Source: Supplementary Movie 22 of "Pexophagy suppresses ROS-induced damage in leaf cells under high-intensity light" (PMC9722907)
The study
The authors compare wild-type Arabidopsis with autophagy-deficient mutants, including atg2 and atg7, and use fluorescent markers to test how leaf cells handle their peroxisomes under normal and high-intensity light.

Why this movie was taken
It belongs to experiments on vacuoles isolated from plants that express a peroxisome marker (RFP-PTS1, magenta) and ATG18a-GFP (green), an autophagy protein that binds the lipid PtdIns3P. In the isolated-vacuole experiments, plants were exposed to high-intensity light (1000 µmol m−2 s−1, blue and red LED; 5 h in the main figure). The vacuoles are probably from the atg7(p4) mutant, but the available text does not give this movie's own legend, so the genotype is not certain. Single panel, confocal microscopy. The printed clock runs from 00:00 to 01:25, probably minutes and seconds. A scale bar is drawn, but its length is not known. Whether the focal plane changes during the movie is not stated.

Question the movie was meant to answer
Where are the ATG18a-GFP and peroxisome signals relative to each other and to the isolated vacuole?

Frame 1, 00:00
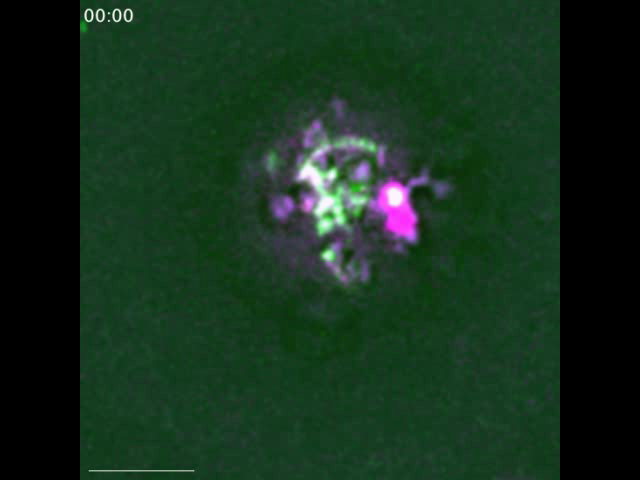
The system is a plant vacuole freed from a leaf cell, along with peroxisomal material still attached to it or held inside. Leaf peroxisomes process photorespiratory glycolate and generate hydrogen peroxide, so strong light can damage them. Normally autophagy delivers worn peroxisomes to the vacuole, whose acidic, hydrolase-rich lumen degrades them. RFP-PTS1 is imported into the peroxisome matrix; ATG18a-GFP reports where this autophagy protein gathers, typically on PtdIns3P-bearing membrane. ATG7 drives ATG8 lipidation, so if this is atg7, recruitment here would not depend on that step. The movie asks whether ATG18a marks peroxisomes, and whether they lie on or within the vacuole.

At the outset ATG18a is concentrated in a patchy meshwork and a thin curved band, as expected if it lies on membrane, though the tonoplast has no marker of its own. RFP-PTS1 is strongest in one large body beside this meshwork, probably a peroxisome or a cluster of them; weaker RFP patches are scattered around. The two markers overlap in parts of the meshwork and in a compact core of the large body, most of which lacks detectable ATG18a, though saturation could exaggerate that core. This plane may graze the vacuole surface, so inside and outside cannot yet be separated.

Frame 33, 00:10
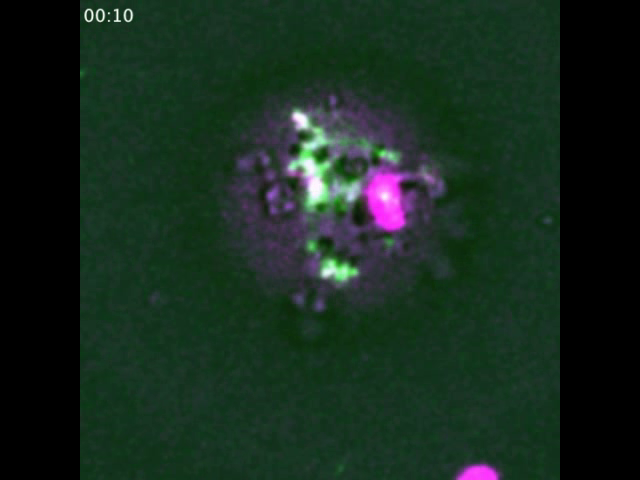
The vacuole is probably being sampled at a different depth, rather than remodelling within ten seconds. Its faint RFP-channel haze now fills a wider, rounder disc, as expected if the plane has moved from a shallow cap toward a broader section, and many structures changed together after holding nearly steady for the first five seconds. A second RFP-rich body enters beyond the vacuole, so not all such material is attached to it.

The haze could be RFP in the lumen, since RFP tolerates acidic vacuoles fairly well, or autofluorescence or out-of-focus light. ATG18a now outlines small dark, rounded gaps in the meshwork, which suggests it lies on membranes around or between unlabelled compartments, with RFP still overlapping in several patches. The large RFP body stays beside the meshwork, but its bright overlap core has shrunk to a point, which weakens the case for a stable ATG18a-rich core. Both markers fall within the disc's outline, yet could still sit above or below the lumen.

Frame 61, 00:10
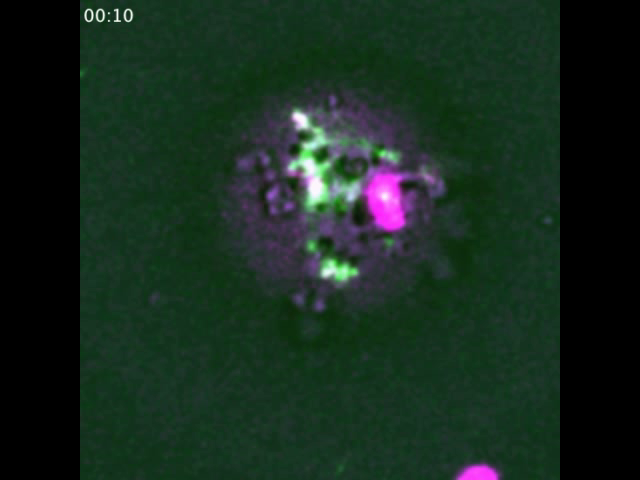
The vacuole and its attached or enclosed material show no visible change, and the clock still reads 00:10. ATG18a keeps the same meshwork around the dark gaps, and the large RFP-PTS1 body keeps its shape and its small overlap point. Even the fine grain of the haze looks the same, so this is one recorded image held on screen. The stillness is therefore not evidence that ATG18a is stably bound or that the peroxisomal material is tethered; free particles would look just as still.

The earlier joint change does not come from such holding. The images at 00:00 and 00:05 are separate recordings in which the meshwork and the large body keep nearly the same arrangement apart from a small sideways drift, whereas the recording at 00:10 differs more widely. A focal shift therefore remains the simplest reading. Whether the two markers lie on or inside the vacuole remains open.

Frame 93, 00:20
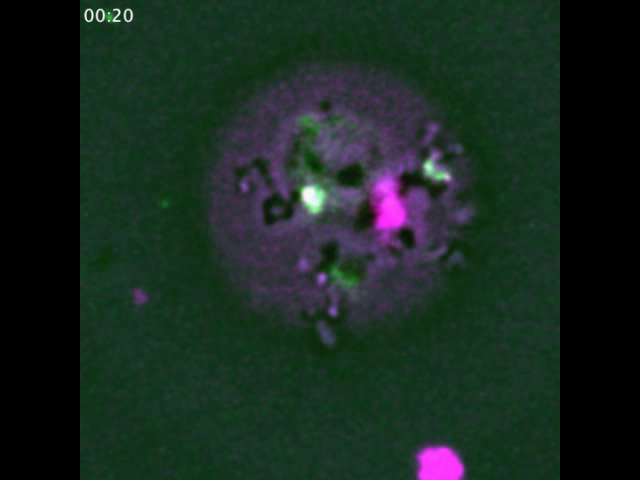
The optical section is probably passing deeper into the vacuole, because the haze disc widens over successive recorded images while the central ATG18a meshwork fades and new material appears near the disc's rim. Bleaching or ATG18a release would not explain why an ATG18a patch near the rim, partly overlapping RFP, sharpens as the centre dims. Osmotic swelling could widen the disc but would not readily explain the rest. This progression strengthens the case for a focal shift.

Much of the meshwork therefore probably lies on or just under the vacuole's cap, with the rim patch following the surface round. One compact body rich in both markers persists and may reach deeper, or simply be bright enough to show out of focus. The large RFP body has narrowed into two lobes without its overlap point. Dark gaps now stand out against the haze, probably unlabelled bodies that exclude it or block light. The separate RFP body shifts relative to the vacuole, so it is probably free.

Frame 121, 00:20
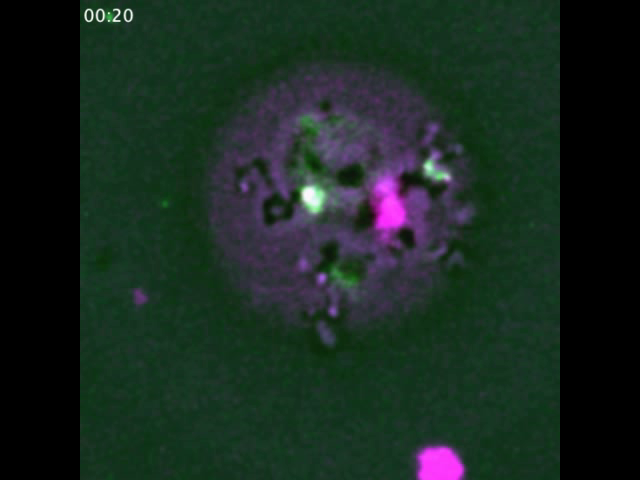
The vacuole and its associated material show no visible change, and the clock still reads 00:20. Even the fine grain of the haze repeats, so this is probably the same recorded image again and says nothing about how firmly anything is held.

This plane does show that the RFP-channel bodies are not alike. The compact body is rich in both RFP and ATG18a, whereas the two-lobed body nearby and the one beyond the vacuole have no detectable ATG18a. If all are peroxisomal, ATG18a is marking only some of them, perhaps those selected for autophagy.

I was too quick to call the large body a peroxisome or cluster. As first seen, it was about 0.4 of the scale bar across, and the body outside is similar, about one-sixth of this section's width. If the bar is 10 µm, as stated for the paper's intact-cell movies, each is about 4 µm, whereas the RFP-PTS1 bodies measured in an intact atg7 cell (Supplementary Movie 7) reach only about 1.6 µm. A chloroplast or its fragment leaking chlorophyll fluorescence into the RFP channel is therefore a serious alternative for both.

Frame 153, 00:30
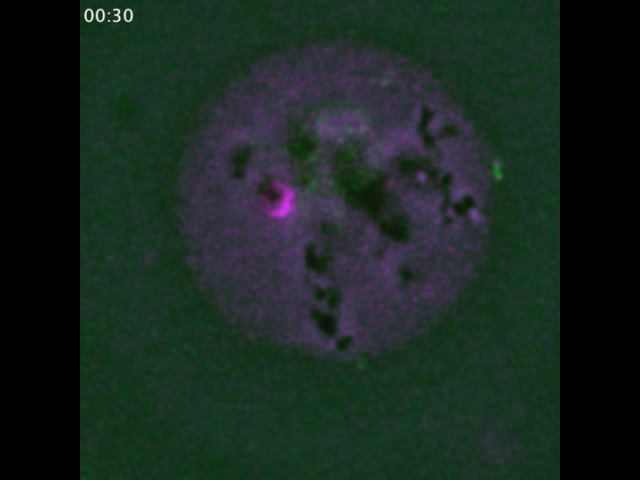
The optical section is probably now well inside the vacuole: the haze disc widens again, while the upper structures blur by 00:25 and largely disappear by 00:30. The compact body that carried both markers loses detectable RFP-PTS1 first, leaving a diffuse ATG18a patch, then fades. It therefore has limited depth, and the two markers do not overlap throughout it, which corrects my idea that it might reach deeper.

A new RFP-rich crescent hugs a dark body already visible at shallower levels, without detectable ATG18a. Haze surrounds it far from the rim, so it is more likely within the lumen or a tonoplast infolding than on the outer face. It could be peroxisomal material pressed against an unlabelled body, or a larger RFP body partly shadowed from above; movement into view is less likely but possible. Small ATG18a spots now touch the rim, probably on surface-attached membrane. The free RFP body has left this plane.

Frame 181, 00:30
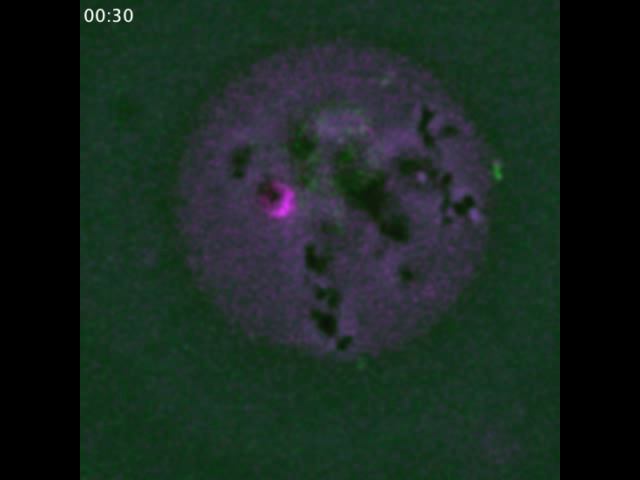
The vacuole and its associated material show no visible change. The clock still reads 00:30 and the grain repeats, so this is probably the same recorded image again and says nothing about whether the RFP-rich crescent or the rim spots are held in place.

This plane does help with the haze. It fills the disc fairly evenly and falls off at the rim, while the weak GFP-channel background continues outside, so the RFP-channel haze is probably mostly lumenal rather than out-of-focus light. It could be RFP released from degraded peroxisomes or the vacuole's own autofluorescence; without a vacuole lacking RFP-PTS1, the two cannot be separated. Lack of an obvious lumenal GFP excess does not exclude delivered ATG18a-GFP, because GFP is dimmed by acid and vulnerable to proteases. The dark bodies look at least as dark as the medium in both channels, which fits light-blocking or dye-excluding material, but does not identify it.

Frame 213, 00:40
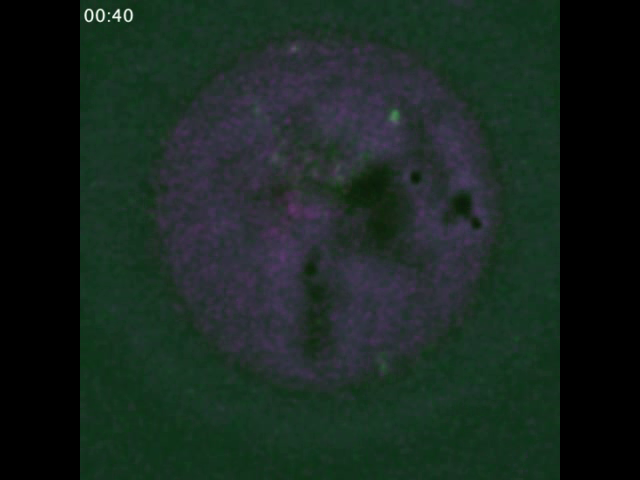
The vacuole probably holds a body carrying both markers deep in its lumen. By 00:35 a compact body, intense in RFP-PTS1 and with a core also bright in the ATG18a channel, sits where the crescent was. The crescent was therefore probably this body's blurred, partly shadowed light, so its lack of ATG18a was misleading. The disc's widening has slowed, as expected near the equator, and the body lies far from the rim, favouring lumen over outer surface, though a tonoplast infolding remains possible. It fits a peroxisome or cluster marked by ATG18a, but saturation, bleed-through or broad autofluorescence could mimic the overlap.

By 00:40 only faint RFP haze remains nearby; the body has probably left the plane, by focus or by drifting, since degradation within five seconds is unlikely. A small ATG18a spot without obvious RFP now lies well inside the rim, so ATG18a-bearing material may also be internal without peroxisomes. The larger dark areas have softened, probably into shadows from material above, while a few small dark bodies stay sharp and so probably lie near this depth.

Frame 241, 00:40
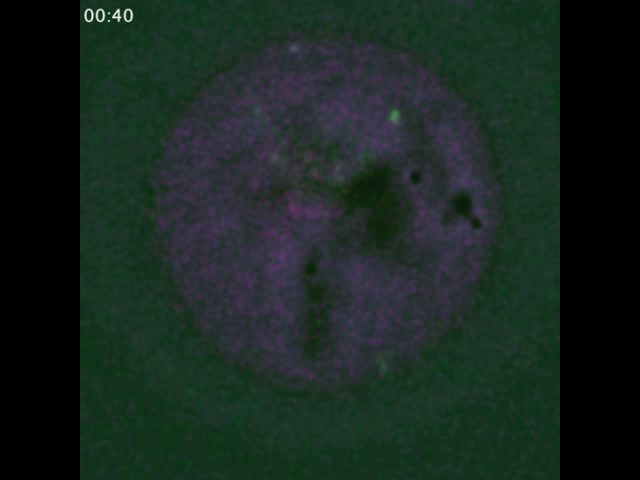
The vacuole and its contents show no visible change, and the clock still reads 00:40. Apart from slight differences in fine grain, this is probably the same recorded image again, so it cannot show whether the internal ATG18a spot is anchored or drifting.

This near-equatorial plane does show that ATG18a is not spread evenly along the vacuole's edge. It appears at only a few small spots there, with no continuous ring, so ATG18a probably gathers on local membrane patches or attached material rather than coating the whole tonoplast. No RFP-rich body sits at the rim in this plane.

The brighter spot inside the rim raises another point: acid dims GFP, so if this spot is truly in the lumen, its ATG18a-GFP may be shielded within a membrane, recently delivered, or in a vacuole that lost acidity during isolation. A tonoplast infolding would also keep it on the cytosolic side.

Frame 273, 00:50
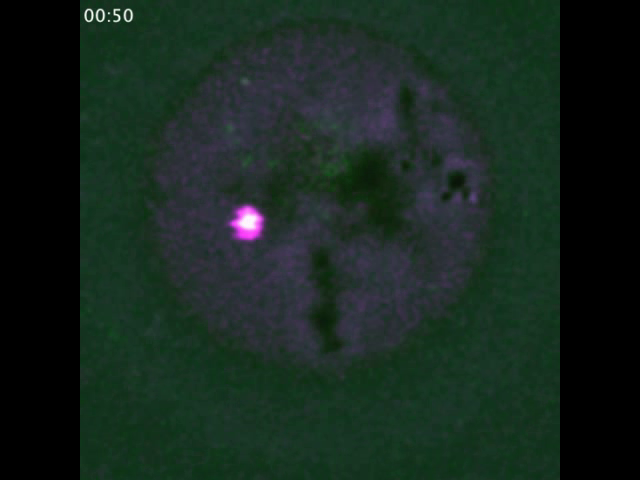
The vacuole again shows a compact body with strong signals for both markers well inside its rim, supporting internal or infolded material. No such body is in plane at 00:45; by 00:50 it appears, with new ATG18a recruitment unlikely since RFP-PTS1 arrives too. If it is the 00:35 body, its position relative to the dark bodies has changed, as expected for loose material in the lumen, but it could be another.

The disc widens slightly, then narrows, while dark bodies blur and resharpen in a broadly similar arrangement. Focus or the vacuole has therefore probably shifted back, so my assumption of steady descent may be wrong; a pass beyond the equator remains possible. An ATG18a spot appears outside the vacuole only at 00:45, probably free debris.

The body spans about one-tenth of the vacuole, probably too large for a single peroxisome unless saturation enlarges it, so a cluster or chlorophyll-bearing fragment is possible. Its bright core could still reflect bleed-through or autofluorescence rather than ATG18a.

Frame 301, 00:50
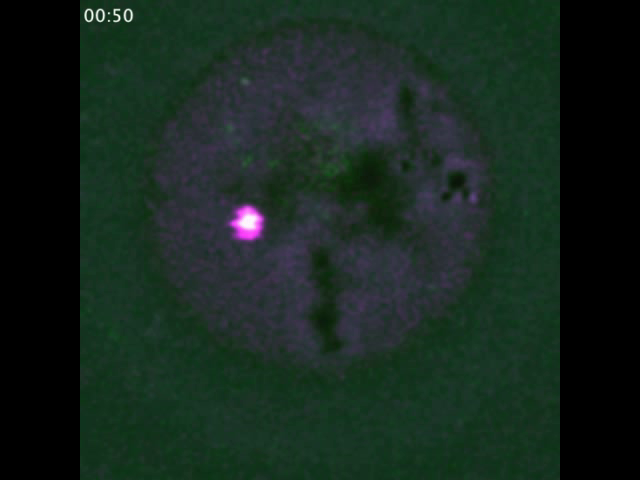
The vacuole and its contents show no visible change, and the clock still reads 00:50. The fine grain also repeats, so this is probably the same recorded image, and it cannot show whether the double-marked body is tethered or drifting.

The body's layout is informative, though. ATG18a on a membrane that fully encloses a peroxisome would tend to form a rim around the RFP-PTS1 matrix, yet here the overlap fills a slightly off-centre core with an RFP-only margin. A rim is not the only pattern expected, however. The study describes peroxisome aggregates in atg2 cells as targeted but not surrounded by ATG18a, and in an intact atg7 cell (Supplementary Movie 7) ATG18a broadly overlies a peroxisomal body, at times leaving an RFP-only edge. There it also spills beyond the RFP, which it does not do here. The core could therefore be ATG18a over or between clustered peroxisomes, or bleed-through or broad autofluorescence, which would also be strongest at the brightest part. This body alone is weak evidence for either.

Faint ATG18a-channel spots and a weak patch beside the large dark area lack obvious RFP, so bleed-through from RFP cannot explain all of that signal. The patch may be out-of-focus meshwork from the vacuole's surface.

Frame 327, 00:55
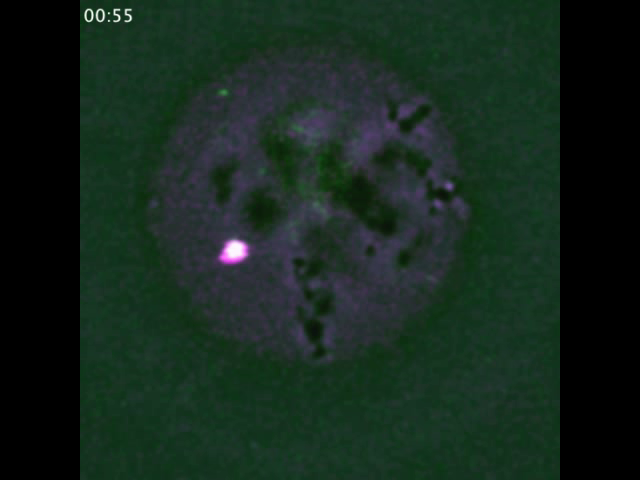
The double-marked body is probably loose inside the vacuole: it has shifted by about one-sixteenth of the vacuole's width, while the chain of dark bodies and the dark cluster at the rim have nearly kept their places. An oblique body sampled at another depth could look similar.

The section is probably moving away from the equator, since the disc narrows by several percent as small dark granules and rods sharpen and faint ATG18a meshwork reappears between dark areas. That favours a return toward the first cap, though the opposite cap remains possible; deflation alone would not bring these structures into focus.

The body's RFP-PTS1 area has shrunk, but the overlap now fills most of it, leaving an RFP-only margin on one side. ATG18a-bearing material may be unevenly placed on a peroxisome cluster, but saturation and bleed-through still prevent a firm conclusion. An ATG18a spot inside the rim, without obvious RFP, again shows ATG18a gathering apart from peroxisomal material.

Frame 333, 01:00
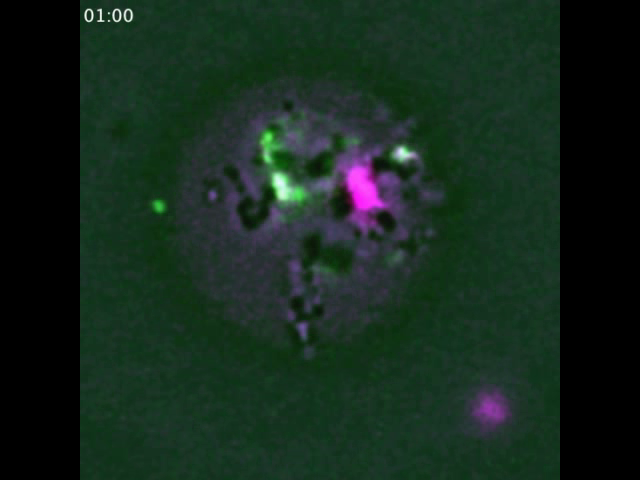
The section has probably climbed back toward the vacuole's first cap: the disc is about one-sixth narrower, and the ATG18a meshwork, large RFP-PTS1 body and rim patch return together in roughly their earlier arrangement, with an RFP body again beyond the vacuole. That makes the opposite cap unlikely, and rapid reassembly within five seconds even less so. The meshwork is therefore probably material held near the surface that persisted while out of plane, whereas the double-marked body is no longer visible here, as expected if it lies deeper.

ATG18a follows the edges of dark bodies as a bent band, overlapping RFP in one stretch but not at its ends. The large body is intense in the RFP channel without detectable ATG18a. If it carries RFP, this weakens simple bleed-through as the explanation for the double-marked body. If it is a chloroplast fragment glowing with chlorophyll, as its size allows, it says little about RFP leaking into the ATG18a channel. Saturation also hides the bodies' true brightness. A separate ATG18a spot lies just outside the vacuole at this depth, either attached to its outer shoulder or free.

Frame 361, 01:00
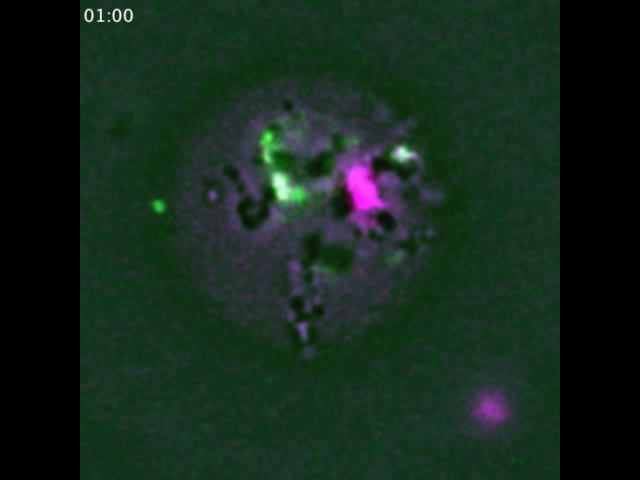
The vacuole and its associated material show no visible change, and the clock still reads 01:00. The arrangement and nearly all the grain repeat, so this is probably the same recorded image and says nothing about how firmly the meshwork is held.

This plane does show that the two markers only partly share their sites. Both are strong in one stretch of the bent band and in the rim patch, which caps a dark rounded body. The large RFP-rich body has no detectable ATG18a, whereas the band's ends and the spot outside the vacuole show ATG18a without obvious RFP. ATG18a may therefore mark a subset of peroxisomes as well as other membranes, if the RFP-channel bodies are peroxisomal.

A chain of dark granules reaches the edge of the haze disc, and its tip lies at or just beyond it. Some of this material is therefore probably cytoplasm stuck to the outer face, and the nearby meshwork could be too.

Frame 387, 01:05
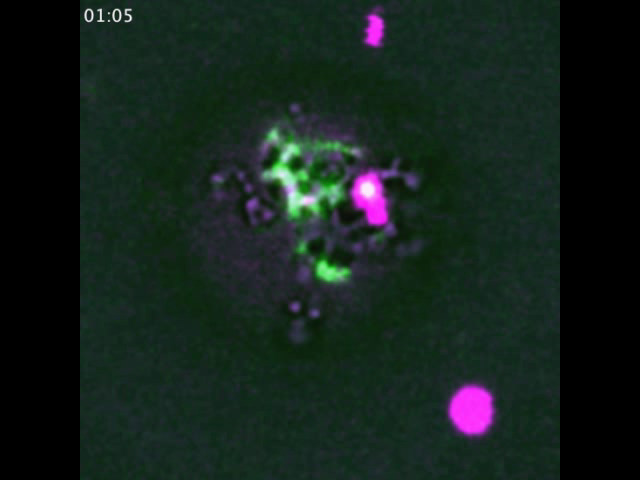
The section has probably moved further toward the vacuole's first cap: the lumenal haze contracts and fades, the rim patch leaves focus, and the ATG18a meshwork returns around its dark gaps. Its recovery after leaving focus makes surface-associated membrane more likely than loose lumenal debris, though it could lie on either side of the tonoplast. ATG18a also forms a sharp patch beside a dark area, largely without RFP, supporting my guess that the weak patch seen deeper was blurred surface material. The GFP-channel background drops by about one-fifth across the whole field, so weak ATG18a is a little harder to judge here.

The large RFP-PTS1 body again has a core strong in both markers, confined to one lobe. Since this core resembles the one seen at the start, I was too quick to doubt its stability; it probably occupies a limited depth. The round body outside looks equally saturated in the RFP channel yet lacks such a core. That argues against simple bleed-through only if it holds RFP rather than chlorophyll, and its size, about 0.4 of the scale bar, leaves that open. Another RFP-channel body has appeared outside; its jagged edge suggests drift during scanning.

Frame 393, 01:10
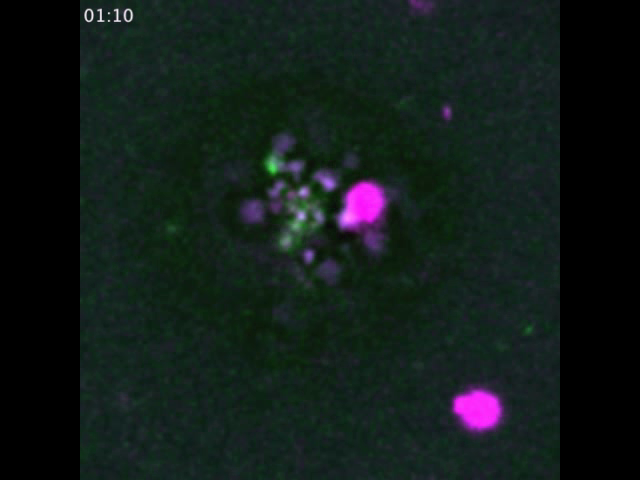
The section has probably reached the very top of the vacuole or just above it: the lumenal haze is gone, leaving a cluster of bodies over a faint darker disc, probably the vacuole's shadow. Emptying of the lumen is less likely, since the structures changed along with the haze. The large RFP-PTS1 body remains intense and well defined here, so it probably sits on the cap's outer face or bulges the tonoplast outward, rather than lying free in the lumen. It has lost its ATG18a-rich core, confirming that this overlap has limited depth, and keeps only a paler patch at one edge.

The ATG18a meshwork has dwindled to fine specks and one distinct spot, as expected if most of its membrane lies slightly deeper. The GFP-channel background has also fallen across the whole field, to about two-thirds of its level at 01:00, so part of the dimming is probably optical rather than ATG18a leaving its membranes. Around the specks, rounded bodies glow weakly in both channels, some near earlier dark gaps. They could be weakly labelled or autofluorescent organelles, but refractile material can also turn from dark to bright with focus. Outside, the RFP-rich bodies have changed shape or left the plane, consistent with loose debris.

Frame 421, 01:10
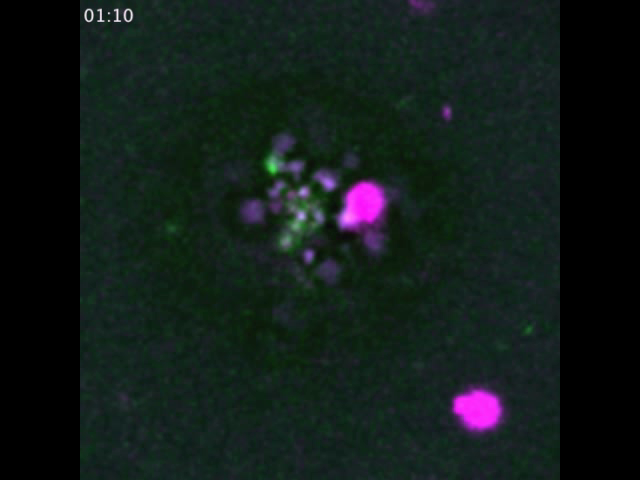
The vacuole and its associated material show no visible change, and the clock still reads 01:10. The fine grain repeats too, so this is probably the same recorded image and cannot show whether the large RFP-PTS1 body is fixed to the cap.

This plane does caution against reading every two-channel signal as ATG18a on a peroxisome. The weakly glowing rounded bodies share a similar channel balance despite differing in size and brightness, which fits broad autofluorescence or scattered light at least as well as separate delivery of two markers. The paler patch at the edge of the large RFP body resembles them, so it may be a neighbouring body overlapping it rather than a remnant of its ATG18a-rich core. By contrast, the distinct ATG18a spot beside one of these bodies and the fine central specks are relatively stronger in the ATG18a channel, so they are better candidates for real ATG18a on membrane.

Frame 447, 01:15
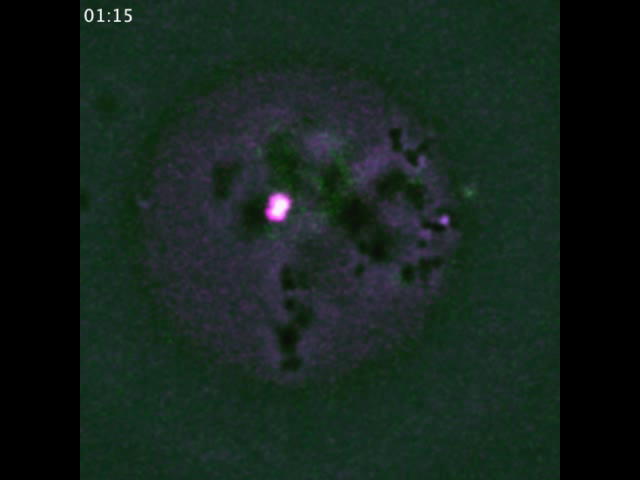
The vacuole's lumen was not emptied at 01:10: the section has jumped back inside, so the RFP-channel haze fills a broad disc and a strongly double-marked body reappears well within it. The haze is only about half as bright above the medium as at 00:30, when the disc was equally wide, so this fading is not explained by depth. Bleaching under repeated scanning is the likeliest cause, and would mean the haze comes from a fluorophore rather than scattered light; leakage from the lumen is possible but not seen.

RFP-PTS1 and the ATG18a channel return together, so the body's absence nearer the cap probably reflected depth rather than degradation followed by new recruitment. This is probably the body seen at 00:55, still inside the lumen or a tonoplast infolding. It is now two-lobed with an RFP-only margin, which suggests a small peroxisome cluster with ATG18a centrally placed, though saturation could produce this layout.

The large RFP body and the free ones are absent here, fitting their place at or outside the cap. Several blurred dark areas lie roughly beneath that body and the weakly glowing ones seen at 01:10, so the overlying bodies probably absorb or scatter light. That strengthens the refractile or autofluorescent reading of the weak glow, and keeps a chloroplast fragment possible for the large body.

